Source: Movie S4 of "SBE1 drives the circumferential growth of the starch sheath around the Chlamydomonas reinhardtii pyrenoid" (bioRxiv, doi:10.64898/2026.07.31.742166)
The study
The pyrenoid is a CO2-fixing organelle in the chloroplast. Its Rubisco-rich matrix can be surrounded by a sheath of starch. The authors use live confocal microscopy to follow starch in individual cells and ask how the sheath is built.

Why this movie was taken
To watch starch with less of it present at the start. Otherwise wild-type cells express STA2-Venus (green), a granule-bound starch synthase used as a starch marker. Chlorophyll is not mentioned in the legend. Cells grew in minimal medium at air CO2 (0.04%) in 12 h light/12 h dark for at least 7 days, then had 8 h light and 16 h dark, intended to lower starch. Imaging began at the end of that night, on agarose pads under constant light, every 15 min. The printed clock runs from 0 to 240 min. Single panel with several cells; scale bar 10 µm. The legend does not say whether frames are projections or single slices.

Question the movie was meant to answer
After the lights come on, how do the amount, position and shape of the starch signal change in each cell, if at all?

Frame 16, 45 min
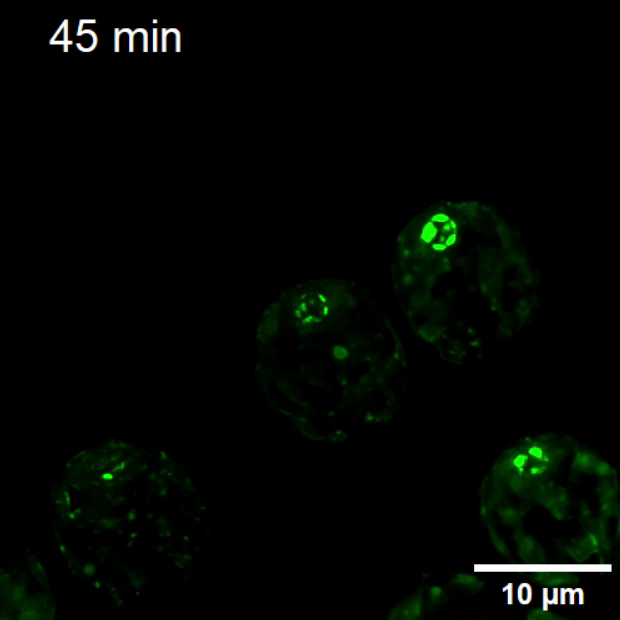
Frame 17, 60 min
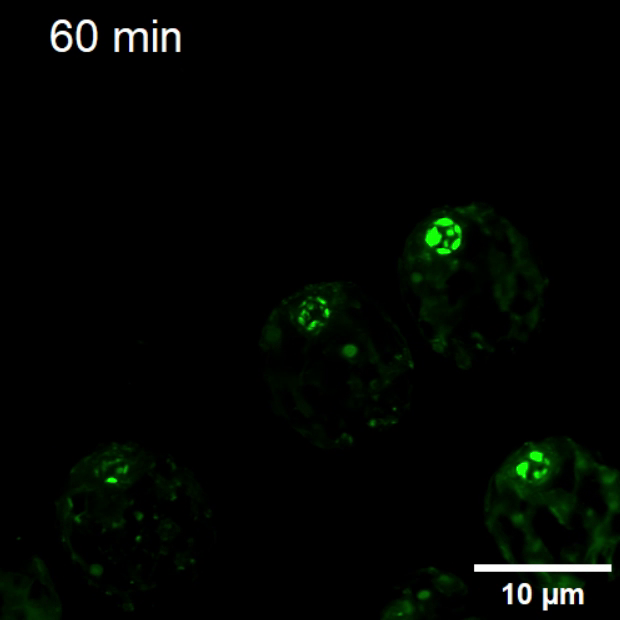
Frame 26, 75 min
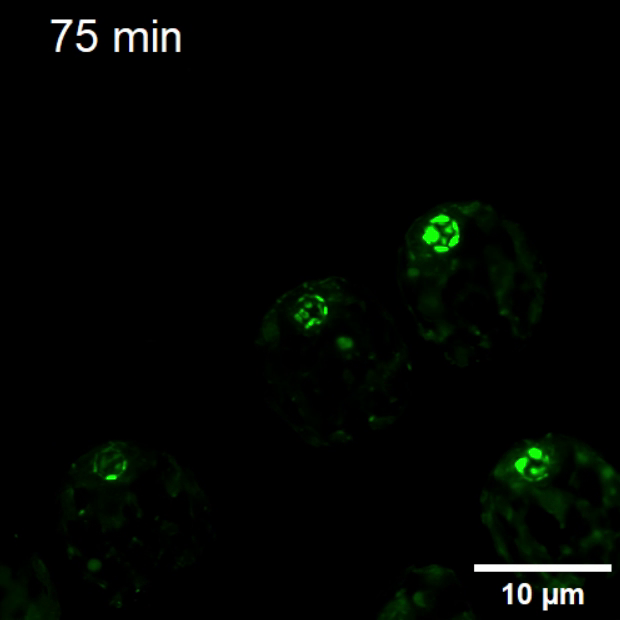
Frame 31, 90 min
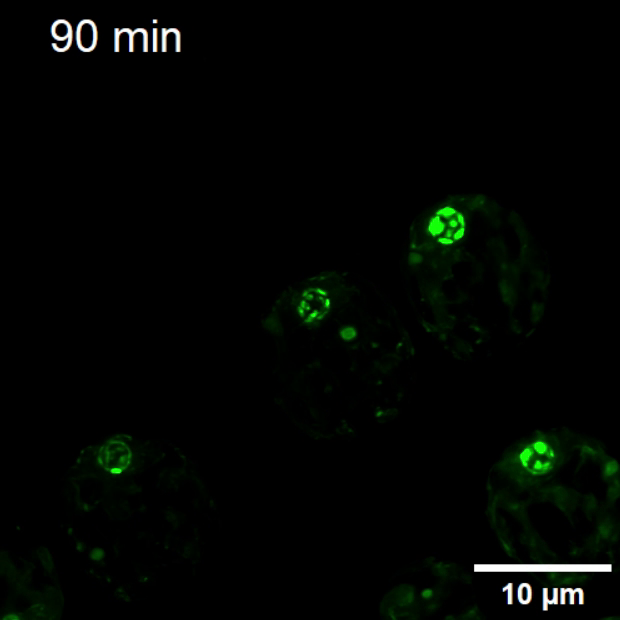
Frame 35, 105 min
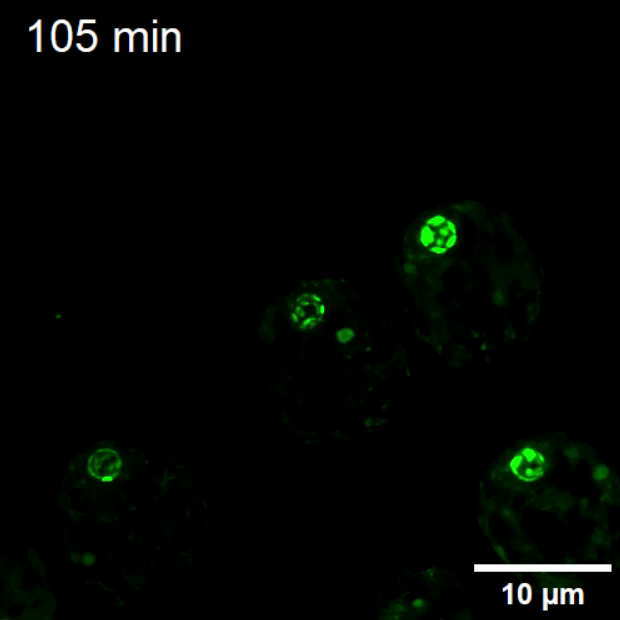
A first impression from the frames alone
Stromal STA2-Venus almost disappears while the pyrenoid signal rises or holds. Seen: diffuse and speckled signal fades from 45 min until three cell bodies are nearly invisible, while sheaths brighten or stay bright. The neighbour's round body fades much less than its stroma. Established: in other work, starch shifts toward the pyrenoid sheath when CO2 is limiting. Inference: the growing sheath may capture free enzyme, or stromal granules may be consumed while sheath starch is made. Bleaching alone fits poorly, but bound protein could bleach more slowly or be replenished.

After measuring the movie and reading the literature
Starch-enzyme signal fades outside the growing starch shell
In 4 of 4 cells filmed after a long night, the tagged starch enzyme fades across the chloroplast while the starch shell around the pyrenoid brightens, but clipping of dim pixels exaggerates the fade and nothing in the movie shows whether the enzyme moves to the shell, is destroyed, or bleaches.

The decisive tests of cause could not be run: there are no raw stacks, unscanned or dark controls, inert stromal reporter or photoconversion. What follows is what is seen.

The pyrenoid's starch sheath grows inside a chloroplast that also holds scattered starch and starch enzyme. In 4 of 4 main cells, STA2-Venus outside the pyrenoid falls from 30 to 240 min, to 9%, 3%, 2% and 18% of its displayed value, while the pyrenoid is brighter at 210 than at 30 min under all eight mask settings. At 240 min this fails for cell B in 3 of 8 settings, and all four pyrenoids dip in the last interval. Before the fade, stromal signal rises 1.4-2.3-fold between 0 and 30 min; the first reader missed this, and a focus shift could explain it.

"Almost disappears" is partly display. Background is exactly zero. One common dimming plus a hidden black offset reproduces the 240-min stroma of all four cells; plausible offsets leave 34-52% of the signal. Images were denoised and deconvolved.

The dawn experiment exists only in this movie. In related CO2-shift movies, S7 wild-type cells lose non-pyrenoid signal in 9 of 9 while the brightest disc is kept or rises; in S5 sbe1 cells both parts fade alike, about 27%. That contrast favours some real depletion, but also shows substantial nonspecific fading. S1 is mixed: stroma falls in 4 of 4 cells, yet the pyrenoid holds in only 1. S2 and S3 are confounded by division.

Cause stays open. Bleaching with fresh label arriving at the sheath, granule breakdown, destruction of unbound enzyme (as believed in Arabidopsis), and transfer all fit. Visible sheath gain is only 18-36% of visible stromal loss, with biases on both sides. The round body that hardly fades is no control: its S1 counterpart lies in a chlorophyll hole.

The source already reports stromal decline with pyrenoid retention after CO2 downshift (Fig. 1). It does not discuss the stroma at dawn, and Fig. 3 is cropped to the pyrenoid. What remains new is the pattern in four air-grown cells of one field, after a long night: a modest, unreplicated extension of a known behaviour.

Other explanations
1. Bleaching everywhere, with fresh label arriving at the sheath, plus clipping: about 30% as the main cause. For: near-common scaling of 4 stromas, roughly exponential loss in B and C (about 1 per h), falling totals, fading in sbe1, and the authors suggest bleaching of old plates in Movie S1. Against: sheath peaks persist (B 152 at 0, 199 at 120, 178 at 240; C 215, 212, 185), so replenishment is required; it does not explain the initial rise; S7 against S5 favours a genotype-linked difference.
2. Clipping alone: under 5%. It enlarges a fade but cannot start one.
3. Breakdown of stromal granules: about 35% as a major contributor. For: local-bright objects fall from 75/60/74/55 to 4/4/1/9; the source reports stromal degradation after downshift. Against: smooth haze fades too; starch itself was not stained.
4. Destruction of unbound enzyme: about 25% contributor. Established view in Arabidopsis; untested in Chlamydomonas.
5. Focus drift as the whole cause: under 5%. Trends are smooth for 3.5 h and Methods describe whole-cell stacks. It may cause the jump from 0 to 15 min. S1 does not show such a jump (field mean 5.05 to 4.44), but its cells were not coming out of darkness.
6. Round body as a bleaching control: rejected. The counterpart in one S1 cell lies in a chlorophyll hole (4-19 against 21-64 around it); that the S4 bodies are the same is inferred.
Contributions overlap and do not sum to 100%.

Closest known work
Nearest: PMC13484568, the source preprint (opened by DOI). Same marker and same opposite trends after high-to-low CO2 transfer. What is left as new: the same trend, preceded by a 0-30 min rise, in air-grown cells leaving an extended night.
PMC13167743 (opened, keyword passages): STA2-Venus rings in wild type at 3 and 21 h of low CO2, scattered puncta in saga1;saga2; still images, no dawn time course in the passages read.
PMC4339375 (opened, keyword passages): Arabidopsis GBSS is delivered to starch by PTST and unbound GBSS is thought to be degraded; bears on fate, not on pyrenoids.
PMC8694700 (opened, keyword passages): peroxide induces starch sheaths; fixed-cell images, no STA2 tracking seen.
PMC8825250 (search abstract only): LCIB moves from stroma to the pyrenoid periphery; a different protein.
The fixed-cell study cited by the source as reference 30 was not read.

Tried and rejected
Pure proportional dimming: poor fit without an offset. Mass balance from display totals: invalid because of saturation, projection, clipping and nonlinear processing. Round body as bleaching standard: rejected. S2 as a no-fade control: rejected, since signal outside bright objects falls 500 to 255k while bright objects go 914 to 1304k during division. S3 as a clean repeat: rejected; before division both parts fade (bright 1701 to 984k, rest 3205 to 2820k by frame 73), then after division bright rises 154 to 923k and rest falls 3423 to 1874k. Whole-field S5/S7 means were replaced by counts of 9 and 8 hand-seeded cells; the brightest disc is only a proxy for the pyrenoid, particularly in sbe1 and at time 0. Literature searches found no dawn time course of this kind.

